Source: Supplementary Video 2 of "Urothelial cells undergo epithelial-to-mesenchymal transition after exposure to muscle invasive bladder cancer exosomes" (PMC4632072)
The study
The authors isolate exosomes (small secreted vesicles) from the culture medium of two muscle-invasive bladder cancer cell lines, T24 and UMUC3, add them to primary human urothelial cells, and test whether the cells' marker expression, migration and invasion are affected.

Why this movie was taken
It is one of three live-imaging videos, apparently one per treatment (PBS control, T24 exosomes, UMUC3 exosomes). The caption does not name the treatment; from the order in the text this one is probably T24 exosomes, but that is unsure. Cells were plated on collagen IV-coated chambered cover glass in medium with PBS or exosomes, left to attach for 60 min, then filmed. Single panel, transmitted light (the paper says phase), 20x objective, no fluorescent marker. One image every 2 min for about 6 h; the printed clock runs from 0 to about 5 h 58 min, and some frames in the file are repeats. No scale bar.

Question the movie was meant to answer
How do individual urothelial cells move, and what shapes do they take, on collagen IV over these hours?

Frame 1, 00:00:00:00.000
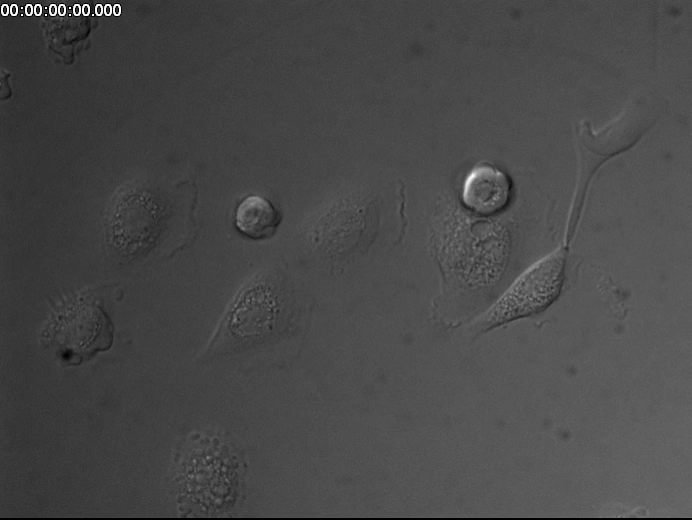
These are primary human urothelial cells, the lining cells of the bladder, plated singly on collagen IV, a basement-membrane protein. In epithelial cells generally, integrins grip such a matrix, Arp2/3-driven actin polymerisation pushes out thin lamellipodia, and myosin II contraction pulls the body forward and frees the rear. Neighbours in intact urothelium hold each other in place, so sparse plating exposes each cell's own motility. The experiment asks whether bladder cancer exosomes alter that behaviour; this movie probably shows T24 exosome treatment, but it cannot show an effect without the control.

About an hour after plating, the cells are at mixed stages of adhesion. Two are still compact, rounded and bright-edged, so they are poorly spread; one sits against or over a flattened neighbour. Several others have flattened around a granular, organelle-rich centre, and some carry a broad thin lamella with a ruffled edge on one side, suggesting they have already polarised. One spindle-shaped cell is the most polarised: its body tapers at one end and at the other narrows into a long stalk ending in a fan-like lamella. The fan is probably an adherent protrusion, but one frame cannot say whether it leads or trails. A few cells have lumpy, blebbed margins, from either incomplete spreading or poor health.

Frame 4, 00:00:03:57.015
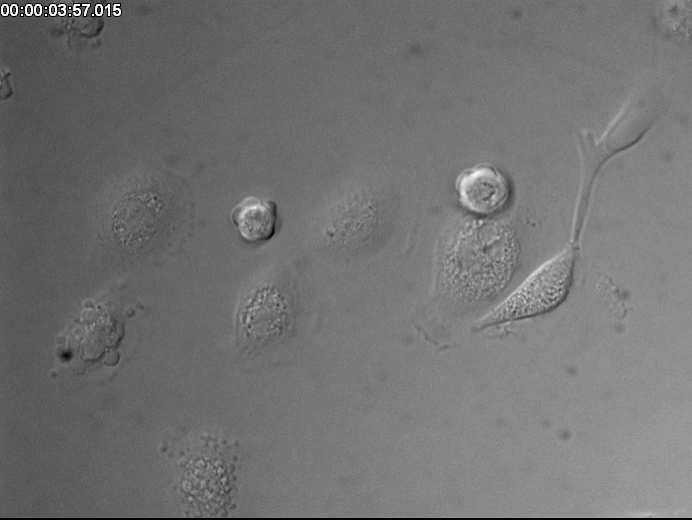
The cells are remodelling their edges faster than their bodies travel, as expected when actin turns over in seconds to minutes but moving the whole cell also needs adhesions to release. The flattened cell below the central pair pulls in its tapered tail between about 2 and 4 min while its granular body shifts slightly away from it, so rear adhesions probably gave way under myosin tension. Beside the spindle cell, the flattened neighbour's ruffled lamella advances outward. Ruffles on other cells change or fade, though a slight focus change could contribute.

The two round cells stay unspread but reshape their surface lobes. The lumpy cell at the side goes from a fairly smooth margin to rounded blebs within 2 min. That probably reflects pressure pushing membrane off a contractile cortex, in either weak adhesion or early damage. The spindle cell's body edges toward its stalk while the fan stays anchored, weakly favouring the fan as its front.

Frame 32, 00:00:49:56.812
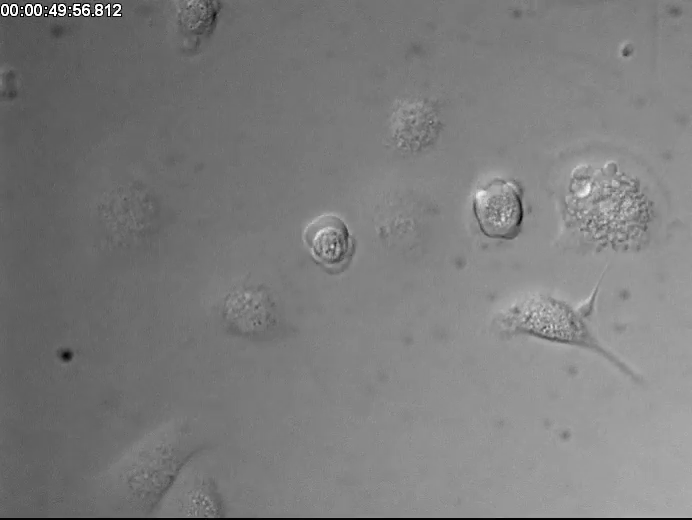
The cells now differ sharply in how firmly they hold the collagen. A granular cell enters at the upper edge at about 4 min, crosses roughly five body widths by 16 min, covering over 1.5 widths in one 2 min step, then stops. That is too fast for ordinary crawling, so the medium probably carried a loose cell until its adhesions caught.

The spindle cell's fan moves away as its stalk thins, and the stalk parts at about 24 min, leaving free ends on both sides; the fan leaves view by about 30 min. The body did not follow, so my earlier reading of the fan as its front looks wrong. The stalk's base persists as one slender process, a second grows from the same end from about 30 min, and the former tapered end broadens.

The vacuolated neighbour suddenly contracts and blebs at 12 min as the spindle body beside it bends, slides along the stalk, then respreads with a broad lamella. The lumpy cell travels, meets the cell below it by 42 min and flattens against it. Blebbing here is therefore compatible with motility and spreading, weakening the damage explanation. The two round cells keep reshaping their lobes; the central one shifts sideways without spreading.

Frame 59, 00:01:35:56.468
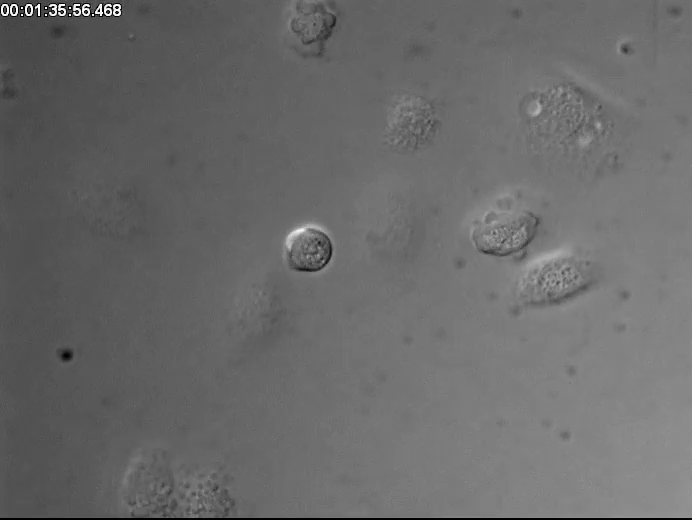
The spindle cell switches from an elongated, tailed form to a slow broadside glide. Its two slender processes shorten from about 58 min and are gone by 80 min, and the body moves sideways by most of its own width, with about three quarters of that shift occurring while the processes are still shortening. Release of these anchors and the glide therefore go together; actin probably drives one wide margin while myosin clears the processes. My earlier idea that a new polarity axis was forming opposite the broad end now looks wrong: the lower process behaved as a trailing attachment and the upper, the old stalk's base, was simply withdrawn. The glide has already slowed by about 90 min.

The vacuolated neighbour travels about a body length away from it, contracting and blebbing near 66 min, then extending a broad lamella and flattening. Its large vacuole persists throughout, so it has not stopped the cell moving or spreading.

The lobed cell above the group moves steadily for over two widths without flattening; weakly adhesive, bleb-assisted migration is possible, but its attachment is unseen. The round cell nearest the spindle cell cycles its lobes, flattens slightly and comes close to it, whereas the central one drifts only slightly and ends smoother, still unspread.

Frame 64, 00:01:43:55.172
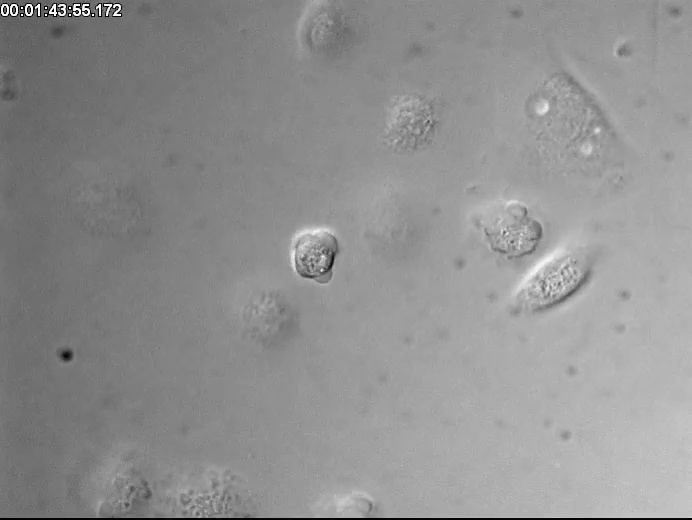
The cells are redistributing tension and adhesion, and the sideways-gliding former spindle cell has largely stalled. It narrows into a steeper-edged lens while staying almost in place, probably because its wide front has lost protrusive drive while cortical contraction continues. The neighbouring round cell repeatedly reshapes its lobes beside it, but a gap remains, so no junction is evident.

The lobed cell above the group smooths out by about 102 min, then shows a broad, curved margin at 104 min. It is probably starting to spread, which would make its earlier bleb-rich travel compatible with later firm attachment, though focus may contribute. The vacuolated cell draws into a tapered shape along a straight edge, suggesting tension between adhesion sites.

The flattened cell below the central round cell shortens its tail and rounds up. The paired cells at the bottom separate, so their contact was not stable. The central round cell stays fairly compact until about 102 min, then extends several blebs within 2 min, consistent with a contractile, still unspread cortex.

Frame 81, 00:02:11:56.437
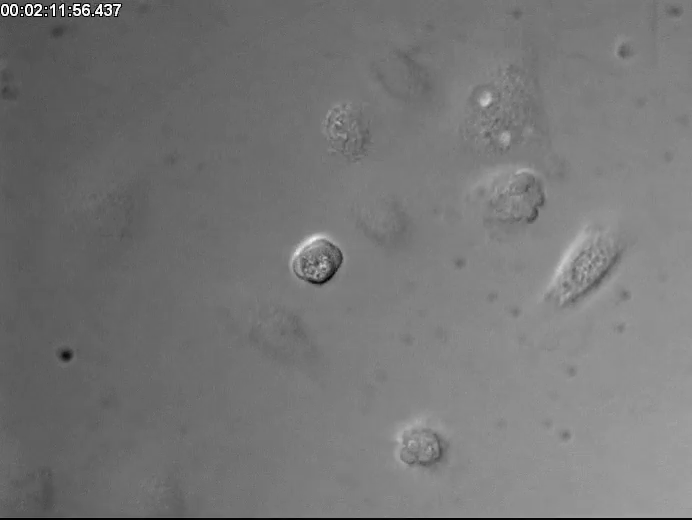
The cells keep cycling between contracted and spread states, and several convert the switch into movement. The granular cell between the upper cell and the vacuologated one, which had scarcely moved since it settled at about 16 min, compacts by 128 min, then jumps most of a body width by 132 min. That looks like stick-slip motion: tension builds until adhesions release. The former spindle cell stays nearly still until about 110 min, advances about half a body width by 124 min, then pauses again. It now moves mainly along its long axis, behind which a thin tail forms, so its polarity has turned from broadside to lengthwise.

Its lobed round neighbour blebs all around as it moves away from it, then partly flattens between 122 and 128 min. A thin margin now borders part of this cell while lobes persist on one side, so adhesion has probably begun to polarise its cortex. The upper cell becomes flat and angular as it advances, supporting the earlier reading of spreading. The vacuolated cell travels with its straight edge trailing, so that edge is probably a tensed rear.

Spreading is reversible: the lowest cell enters rounded, flattens by 122 min, then rounds again by 132 min. The central cell still only reshapes its lobes.

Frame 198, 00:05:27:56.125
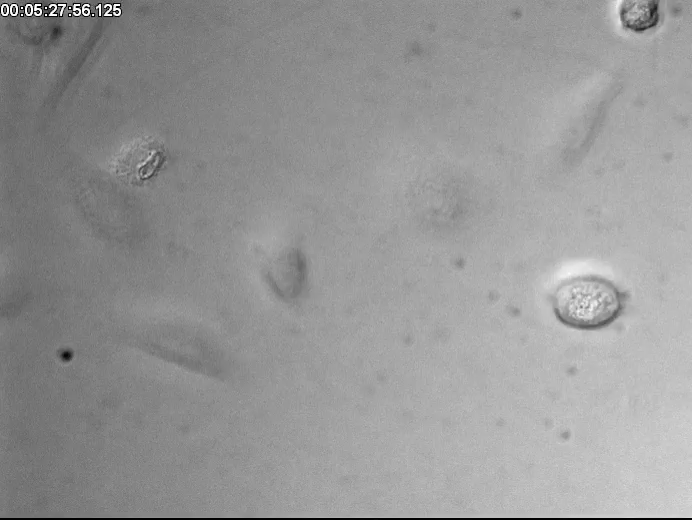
Over these three hours the cells redistribute by repeatedly releasing, rounding and respreading, each on its own path. The central round cell never flattens: still lobed, it first moves toward the granular cells, then reverses, and ends at the upper edge about seven widths from its start. The former spindle cell rounds up by about 164 min and leaves the field by about 220 min, more than twice as fast as before, so rounding here accompanies travel. The vacuolated cell blebs, becomes a smooth sphere near 174-180 min, respreads and leaves; its lobed neighbour stays and flattens.

The lowest cell crosses to the opposite side and becomes the upper crescent, while one bottom cell crawls under or over a flat cell for about half an hour before parting from it. They are probably now the small tapered cell and the lens-shaped cell; which is which is less certain while they overlap. The granular cell stalls again beside a flat neighbour and now shows a loop-like inclusion.

A new granular cell enters from the upper edge at about 214 min, becomes a smooth sphere by about 288 min, flattens into a broad lens by 304 min and rounds into a thick oval. It stays one cell, so mitotic rounding is unlikely. Simultaneous movement in opposing directions past still cells indicates individual migration rather than stage drift or uniform flow.

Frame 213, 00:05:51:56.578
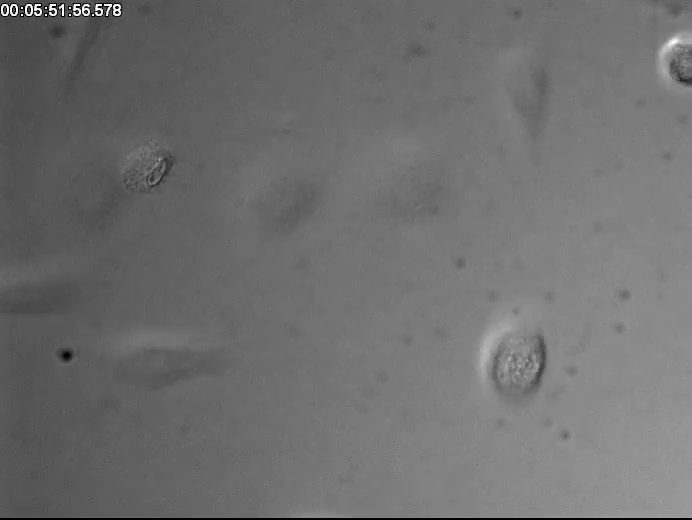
The thick oval cell runs another spread-and-contract cycle and uses it to move more than a body length. Within about 4 min it loses its smooth rim, and by 36-38 min past the hour it has flattened with an irregular margin while drifting toward the central cells. By 44 min it has elongated at right angles to its old axis. It then compacts and moves along this new axis. New adhesions probably gave myosin something to pull against as polarity turned. It again stays one cell throughout, as expected for a contractile cycle rather than division.

The small tapered cell draws in its tail, broadens into a flat lens by 36 min and advances about a body length. The upper crescent shortens, then narrows into a tail as it drifts sideways, so gliding is not a fixed state. The round cell at the upper edge, still the formerly central one, travels over a body width without flattening, so full spreading is not required for displacement. The granular cell with the loop-like inclusion barely moves, while its flattened neighbour slides against or beneath it.

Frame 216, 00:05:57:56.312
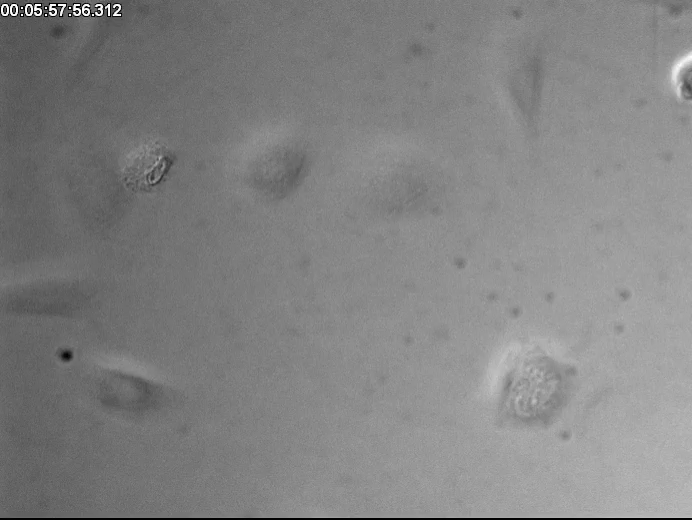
The thick cell begins a further spreading phase, so its contracted state was again temporary. It first tapers at its rear, then loses its steep rim over about 4 min and ends as a flatter, angular cell about half a body length further on in the direction it had already taken. The corners are probably new adhesion sites holding the margin under tension.

The lens-shaped cell below the inclusion-bearing cell does the reverse: it draws in its long end within 2-4 min and shortens as its body shifts away from that end, consistent with myosin-driven rear release. One flat central cell narrows, then broadens as it travels most of a body width. The round cell keeps moving out of view unspread, and the inclusion-bearing cell stays put.

At the end, these cells still move individually, with unsynchronised spread-and-contract cycles and no stable contacts evident. Whether exosomes shaped this requires the PBS movie.

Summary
Urothelial cells on collagen IV move individually by cycling between contracted and spread states. Known mechanisms probably explain this: actin polymerisation extends thin margins, integrins anchor them, and myosin II contracts the body and frees the rear. Early on, rounded, flattened and spindle-shaped cells coexist, and one loose granular cell drifts in at 4 min and holds fast from 16 min. At about 24 min the spindle cell's stalk to its fan parts; its two remaining processes are gone by 80 min as it glides broadside, it stalls by about 90 min, then moves lengthwise from 110 min. Its vacuolated neighbour contracts, blebs, travels and respreads. Lobed cells move while poorly spread; one flattens after about 104 min, another partly between 122 and 128 min. The former spindle cell rounds up by about 164 min and leaves faster than it had glided. The central round cell crosses about seven widths to the upper edge without ever flattening. A large cell that enters at about 214 min becomes a sphere, a lens, a thick oval, and then spreads, turns, compacts and spreads again by 5 h 58 min, remaining one cell. Contacts last from minutes to about half an hour, and no lasting junctions are evident.

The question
The movie answers the question well for these few cells. It shows varied, unsynchronised single-cell movement: some cells barely shift, while others glide broadside, jump after compacting, or move as blebbing or smooth rounded bodies. Shapes include round, lobed, flat, spindle, lens and crescent forms, and individual cells switch between them. The best evidence is 0 to 50 min for the spindle cell, 50 to 124 min for its glide, stall and turn, 128 to 132 min for compaction and jumping, 2 h 12 min to 5 h 28 min for the central cell's unspread journey, and 4 h 38 min to 5 h 58 min for the oval cell's cycles. Most identities can be followed throughout, but they are less certain where cells overlap, and soft focus hides thin margins. Lens-shaped cells and rounded cells also occur in the paper's other two movies, so these shapes are not unique to this treatment. With unlabelled treatments, few cells and one field each, no exosome effect can be judged.

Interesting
First, the spindle cell's fan has no evident granular body, yet it pulled away until its stalk parted. It may have been shed as an anucleate fragment; a separate cell is also possible, because the fan soon leaves the field. Confidence is low. Membrane and nuclear dyes with faster imaging over a wider field would show whether it separates and survives.

Second, rounding often goes with faster travel: the former spindle cell more than doubled its speed after rounding, and the central cell went furthest without spreading. In fish keratocytes, weakly adhering cells are small, round and slow (PMC3086868), so weak adhesion alone may not explain this; in zebrafish embryonic cells, raised myosin II contractility switches cells to a fast rounded, bleb-based mode (PMC4328143). I am confident in the movements but only moderately in the mechanism, since passive rolling is not excluded. Actin and paxillin reporters, with ROCK or Arp2/3 inhibition and different collagen IV densities, would test it.

Third, the vacuolated cell moved and respread, whereas the granular cell with a loop-like inclusion stalled. The first of the companion movies also contains nearly immobile granular cells with ring-like or loop-like inclusions, so this may be a recurring non-motile state unrelated to treatment. The compartments could be macropinosomes, engulfed material or stress vacuoles. Dextran uptake, LAMP1 labelling, a viability dye and labelled exosomes, scored against cell tracks in all three treatments, would separate these.

